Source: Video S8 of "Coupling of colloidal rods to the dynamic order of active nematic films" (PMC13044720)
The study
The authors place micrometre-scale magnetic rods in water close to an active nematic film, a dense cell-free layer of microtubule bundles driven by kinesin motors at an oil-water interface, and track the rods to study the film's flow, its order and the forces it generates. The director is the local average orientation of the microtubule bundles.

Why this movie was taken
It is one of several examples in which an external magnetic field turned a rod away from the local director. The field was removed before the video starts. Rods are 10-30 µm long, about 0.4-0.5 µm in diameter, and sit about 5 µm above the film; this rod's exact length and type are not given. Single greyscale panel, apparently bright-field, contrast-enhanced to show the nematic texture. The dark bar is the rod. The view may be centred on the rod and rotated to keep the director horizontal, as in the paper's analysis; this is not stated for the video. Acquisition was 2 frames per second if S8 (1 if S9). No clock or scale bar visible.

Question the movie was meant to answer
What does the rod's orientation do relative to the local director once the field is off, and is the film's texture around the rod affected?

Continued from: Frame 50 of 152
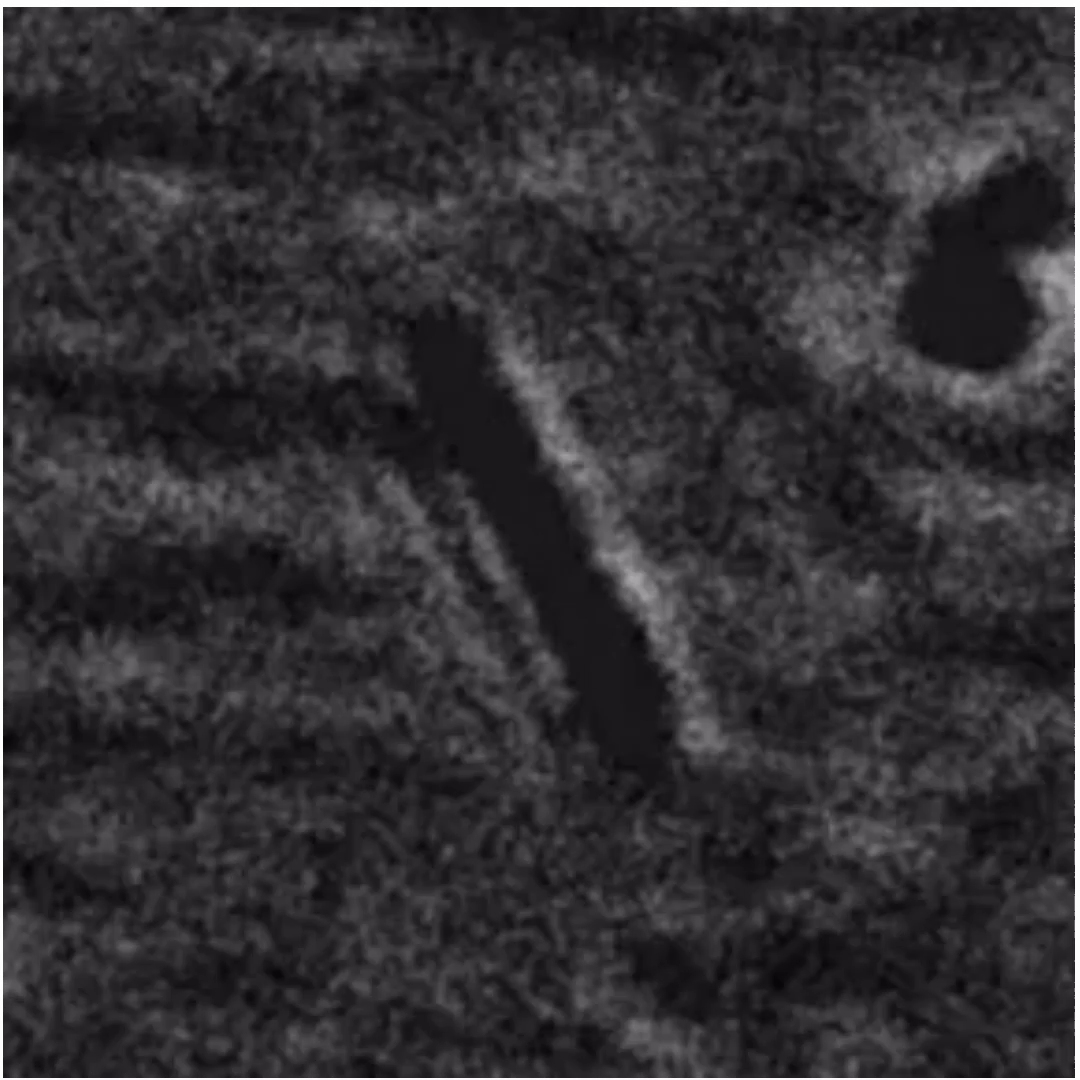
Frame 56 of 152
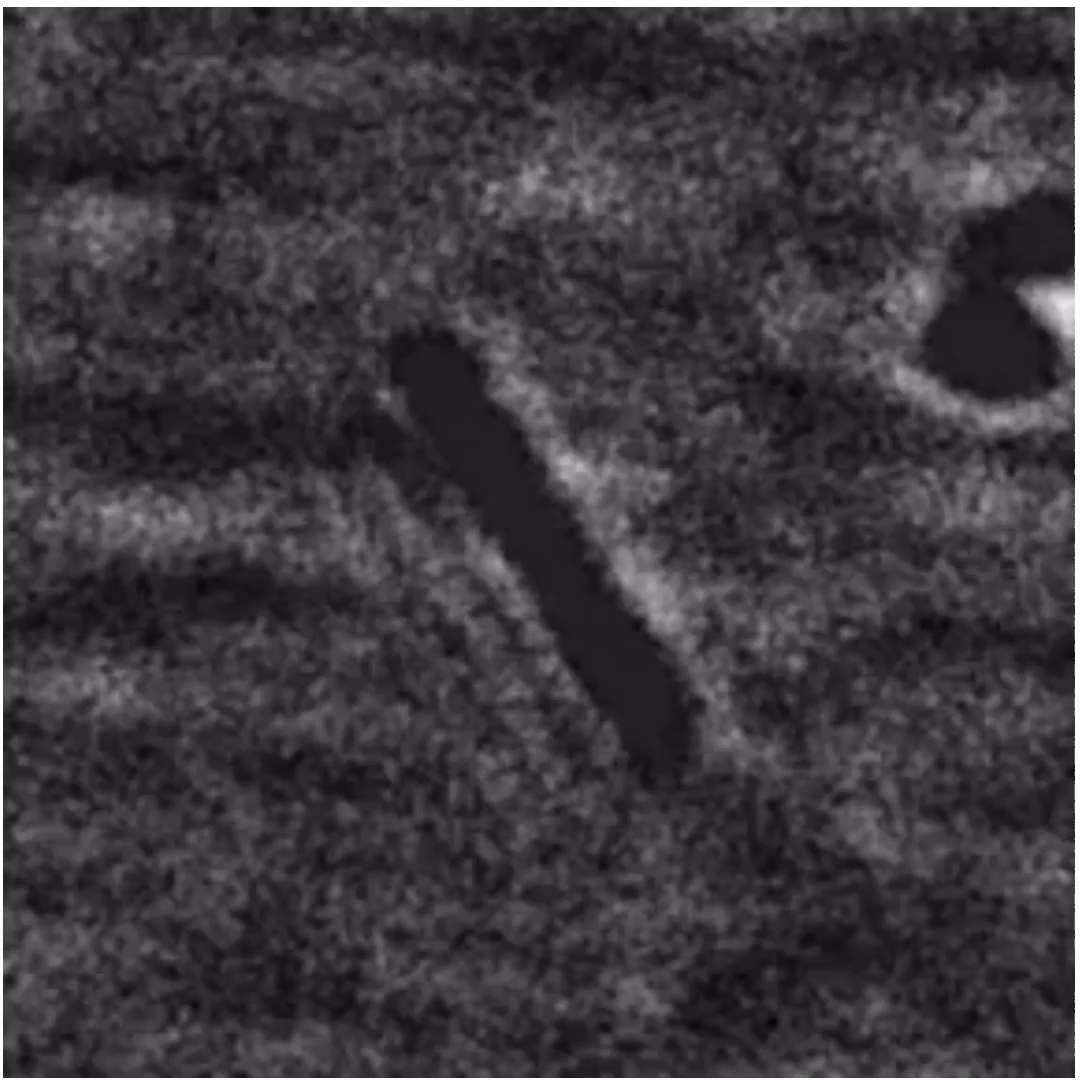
The rod keeps turning toward the director, gaining another 5-6 degrees to lie about 53 degrees from the bundles. The gain spans four fresh images and is uneven: little turning at first, then most of it in the last two.

For once the film's own motion can account for much of this. Its striations spread along the director by about 3%, close in across it by about 2% and swirl by about 2 degrees in the rod's sense; by rough calculation these together would turn a thin rod about 4 degrees. Motor-driven extension is the likely origin of the stretching part.

The second body shows both parts of a stretching pattern. Relative to the rod it moves outward along the bundles by 3-5% of the rod's length and inward across them by about 5%, so its bearing turns roughly 3-4 degrees opposite to the rod, which a uniform swirl would not do.

The broad striations are not quite fixed: their average slope flattens by about 3 degrees in the same sense as the rod, in keeping with the swirl. This is seen far from the rod, so it need not be a response to it. Any slope beside its flank cannot be separated from the fringes, so bundle bending remains unresolved.

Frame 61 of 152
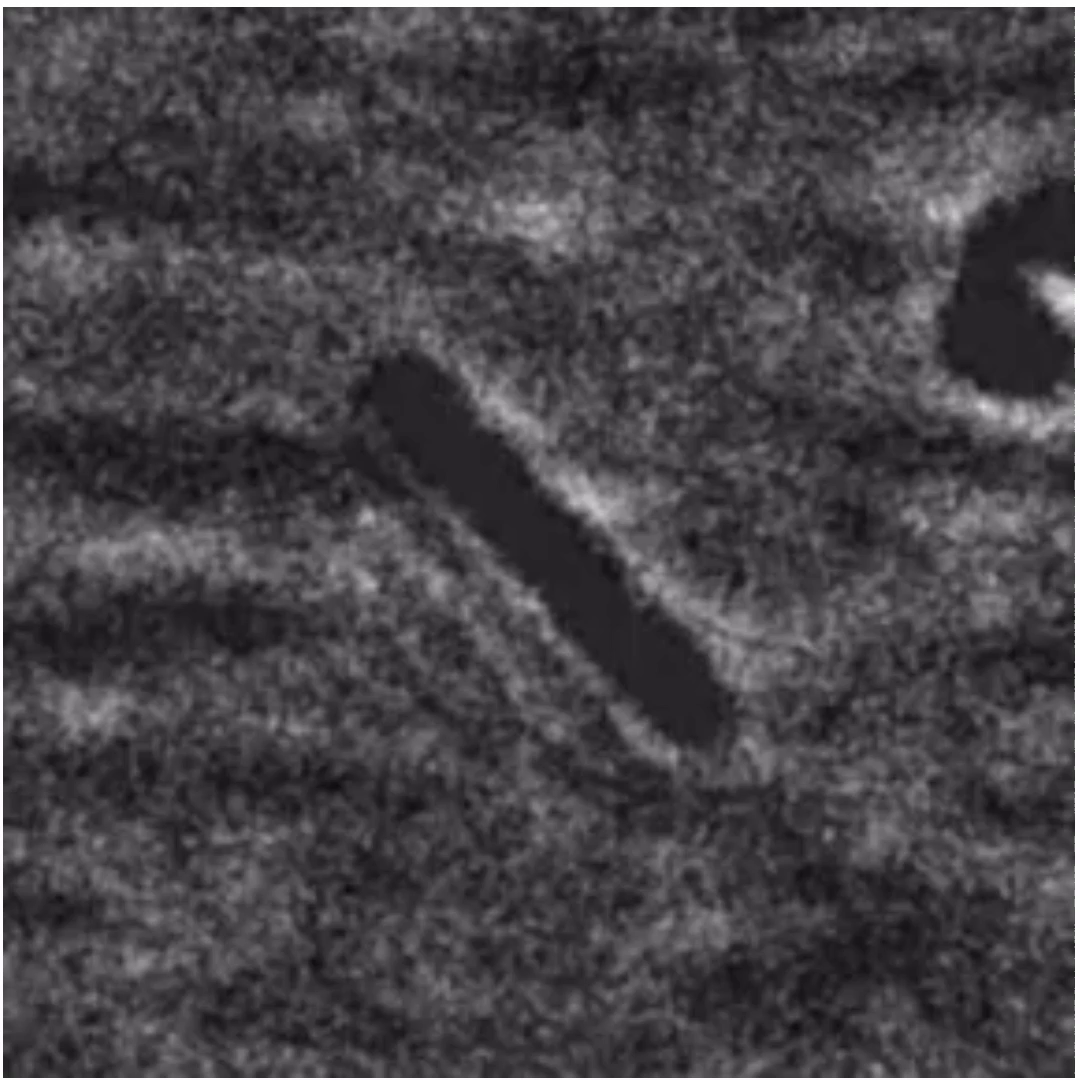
The rod now turns toward the director faster than before, gaining about 10 degrees over three fresh images, and lies about 44 degrees from the bundles, roughly halfway to alignment. Every fresh image adds to the turn.

The film does not speed up to match. Its striations close in across the director by about 2% in these three images, much the same pace as earlier, and by rough calculation such flow would turn a thin rod only about 2 degrees, even though its torque is near its greatest at this angle. A burst of motor activity in the surrounding film is therefore not supported; a torque acting closer to the rod, such as flow on its own scale or an elastic coupling to the bundles, is more likely to supply the rest.

The second body helps little: it moves slightly outward along the bundles, does not clearly approach across them, and its bearing barely changes. Striations on both sides of the rod shift the same way across the director, but those on the second body's side shift more than twice as far as those on the other, so inflow is superimposed on a relative drift of rod and film.

The striations away from the rod keep their direction. Curved lines at its flanks now merge into them, but fringes could produce this, so bundle bending remains unproven.

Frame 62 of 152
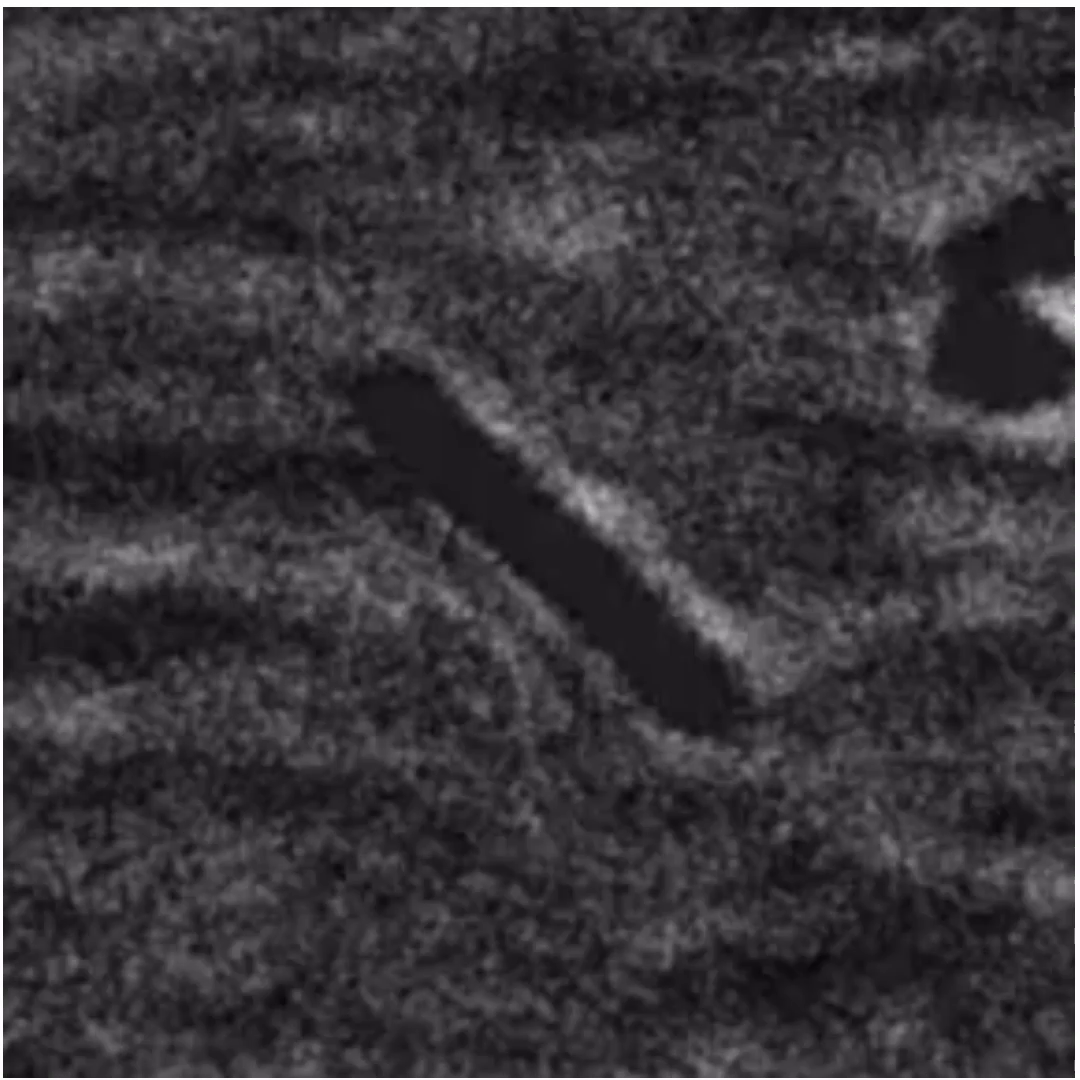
The rod keeps turning toward the director, gaining about 4 degrees in one fresh image to lie roughly 40-41 degrees from the bundles, now past halfway to alignment. Stretching flow from motor-driven bundle extension exerts nearly its greatest torque on a rod at this angle, but the film closes in across the director by less than 1% in this step, enough to turn a thin rod by only about half a degree. Something else, perhaps elastic coupling or flow on the rod's own scale, probably adds to it.

The second body again approaches across the bundles, by a few percent of the rod's length, and its bearing turns slightly opposite to the rod, against a uniform swirl. It shows no outflow along them, and its changing outline leaves the shift uncertain. Striations on its side of the rod move toward the rod slightly more than those beside it do, hinting at inflow from that side; no matching movement toward the rod is clear on the other.

On the flank away from the second body, a striation leaves the director and curves down beside the rod, ending steeper than it. A simple fringe should stay parallel to the rod, so local bundle bending becomes more plausible, though not established, while the broader texture keeps its direction.

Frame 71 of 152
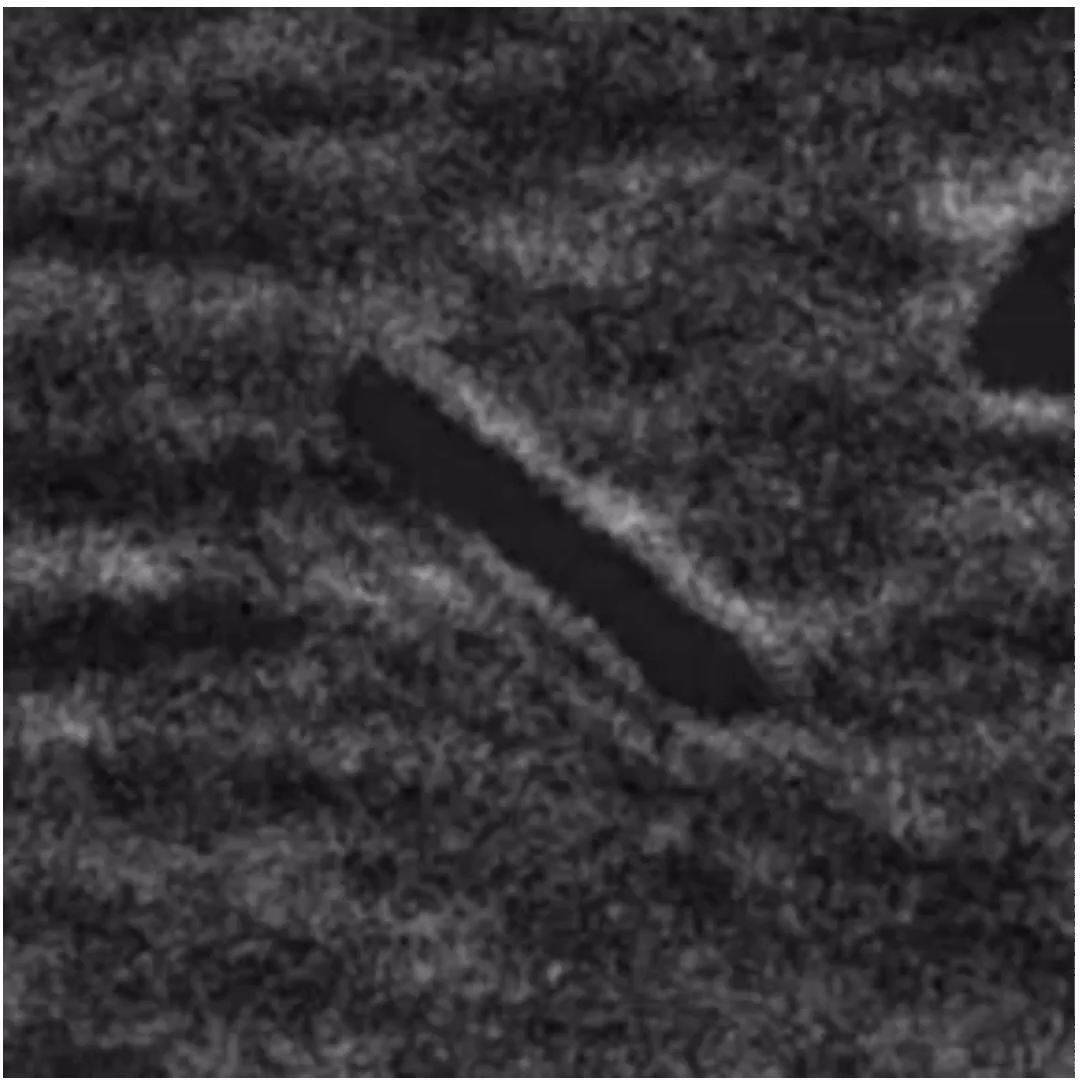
The rod continues toward the director but more slowly, gaining about 5 degrees over six fresh images to lie about 36 degrees from the bundles. It gains some 3 degrees in the first two, holds still through the next three, and gains about 2 more in the last.

The film does not slacken with it. Striations on the two sides of the rod move toward its level from opposite directions, closing in across the director by 5-6% in all, and by rough calculation this would turn a thin rod about 3 degrees. A local weakening of motor-driven extension is therefore not the cause of the slowing. Rather, the extra torque that drove the rod faster than the flow has faded, or thermal kicks have opposed it.

The second body first approaches the rod's level by a few percent of the rod's length, then moves back out in the last two images, and ends about 5-7% farther out along the bundles. The outward motion fits extension, but it is partly leaving the view and is becoming a poorer flow marker.

The curved striation that ended steeper than the rod does not persist; the line on that flank is again nearly parallel to it. That weakens my case for bundle bending and favours a fringe over changing texture. The broad striations keep their direction.

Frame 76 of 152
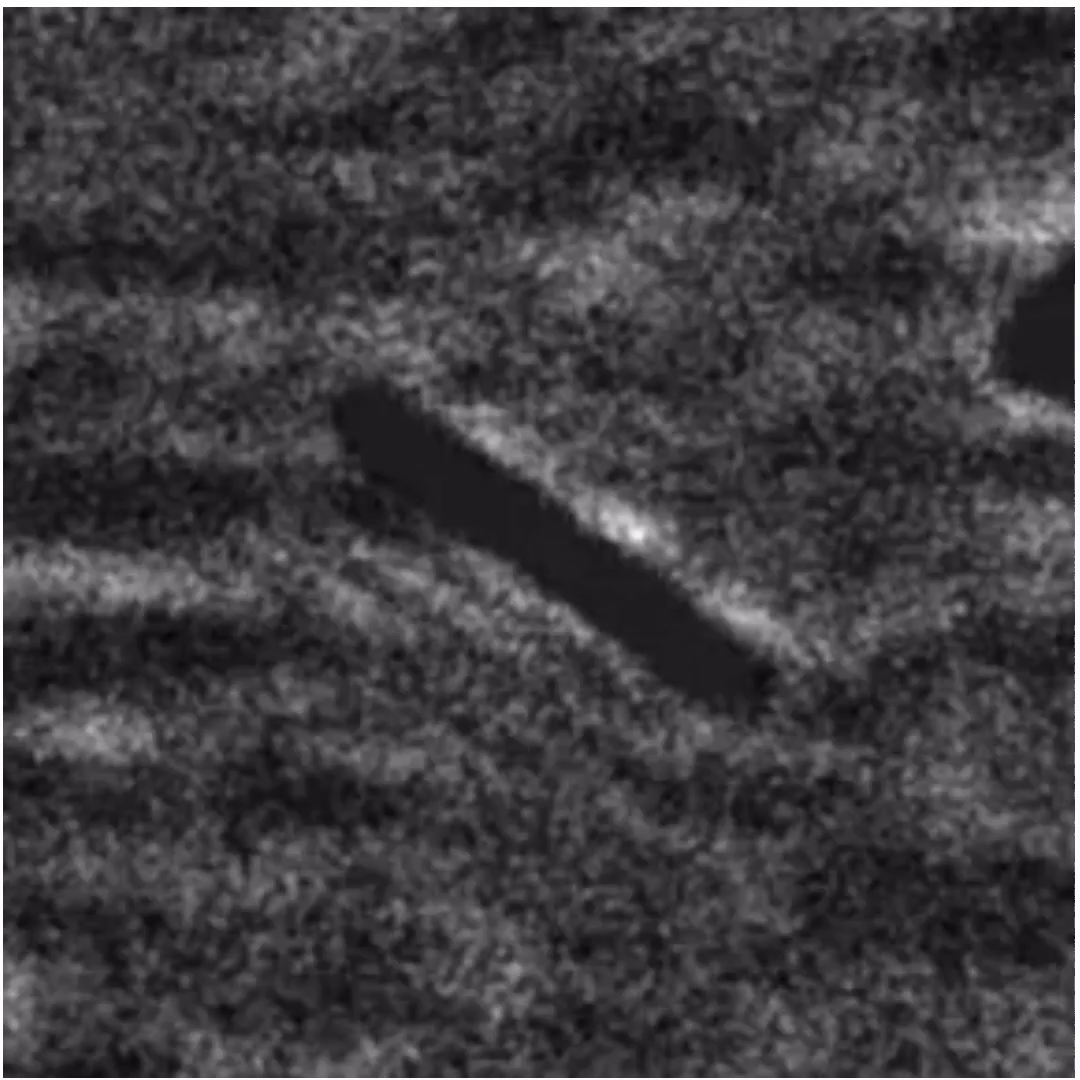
The rod continues toward the director, gaining about 3 degrees over three fresh images to lie about 33-34 degrees from the bundles. The turning is uneven: a degree or so forward, about a degree back, then 2-3 forward, so it has neither stopped after the recent slowing nor returned to its fastest pace.

The film keeps stretching at much its usual pace. Striations on both sides shift the same way across the director, mainly relative drift, but those on the second body's side move more than twice as far, so the film closes in by about 2-3%. By rough calculation that would turn a thin rod by nearly 2 degrees, about half of the gain; the unevenness is small enough for thermal kicks to contribute.

The second body moves outward along the bundles at every fresh image, by about 5% of the rod's length, with little change in its level across them. This supports extension, though it is increasingly cut off by the edge of the view.

The flank lines flatten with the rod while the broader striations keep their direction, so the film shows no resolvable reorientation.

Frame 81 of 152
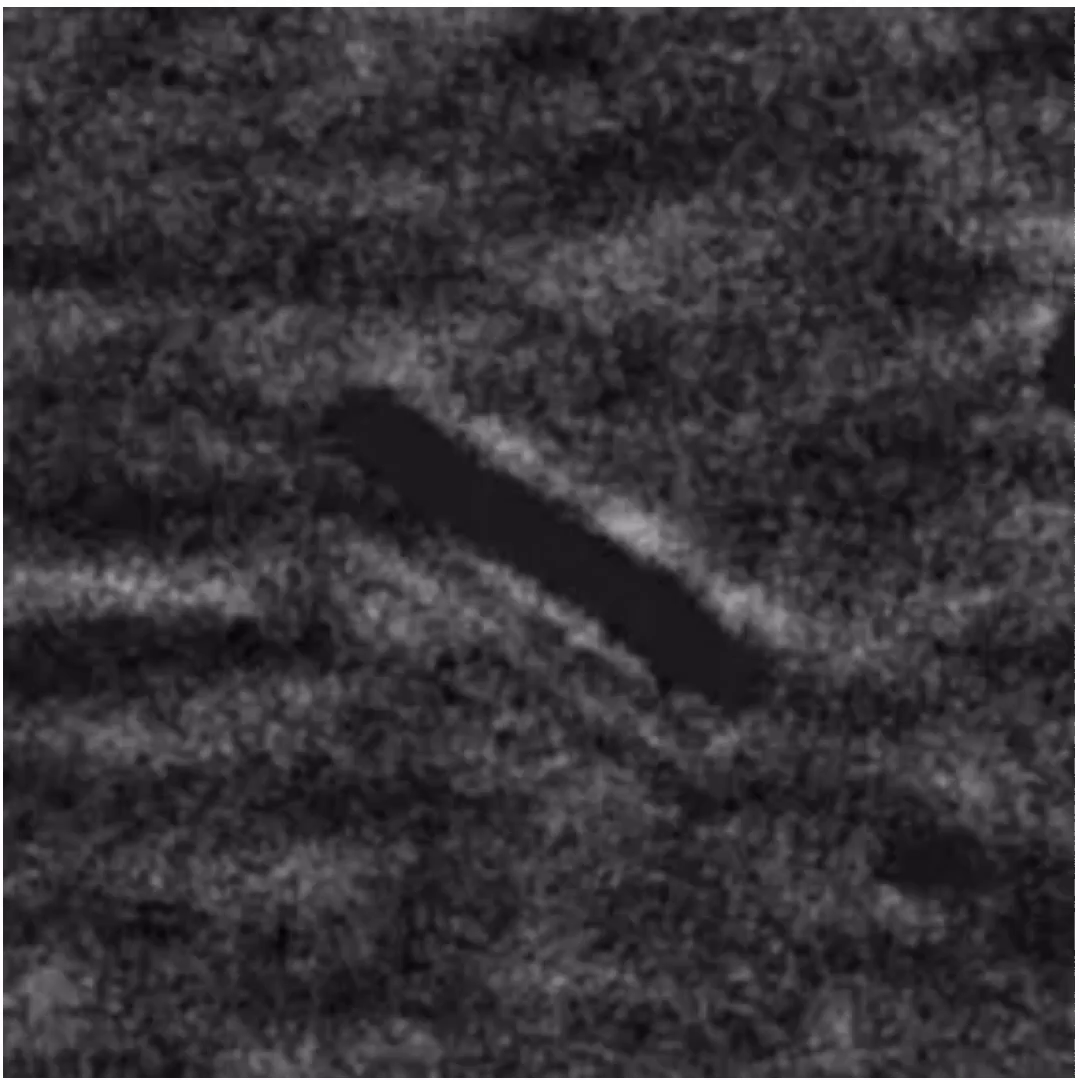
The rod nearly pauses in its turn toward the director, gaining no more than a degree or two over two fresh images, which is close to what its edges allow. It remains about 33-34 degrees from the bundles, so it has yet to align.

The film goes on stretching. Its striations close in across the director by 2-3% over this interval, and by rough calculation that would turn a thin rod by between 1 and 2 degrees, which is about what it does. The rod is therefore now turning no faster than the surrounding flow would carry it, and what has gone missing is the additional torque behind its earlier, faster turns. Thermal kicks could also hide a small gain.

The second body agrees that extension continues: its visible edge moves about 10% of the rod's length farther out along the bundles, more in the second image than the first. Independent drift or reshaping could contribute, and with most of it out of view, its level across the bundles is no longer reliable.

The fine film texture changes while the striations away from the rod broadly keep their direction. Lines beside the flank become sharper and extend past the rod's end, but they stay close to parallel with it and probably remain fringes, so bundle bending is still unresolved.

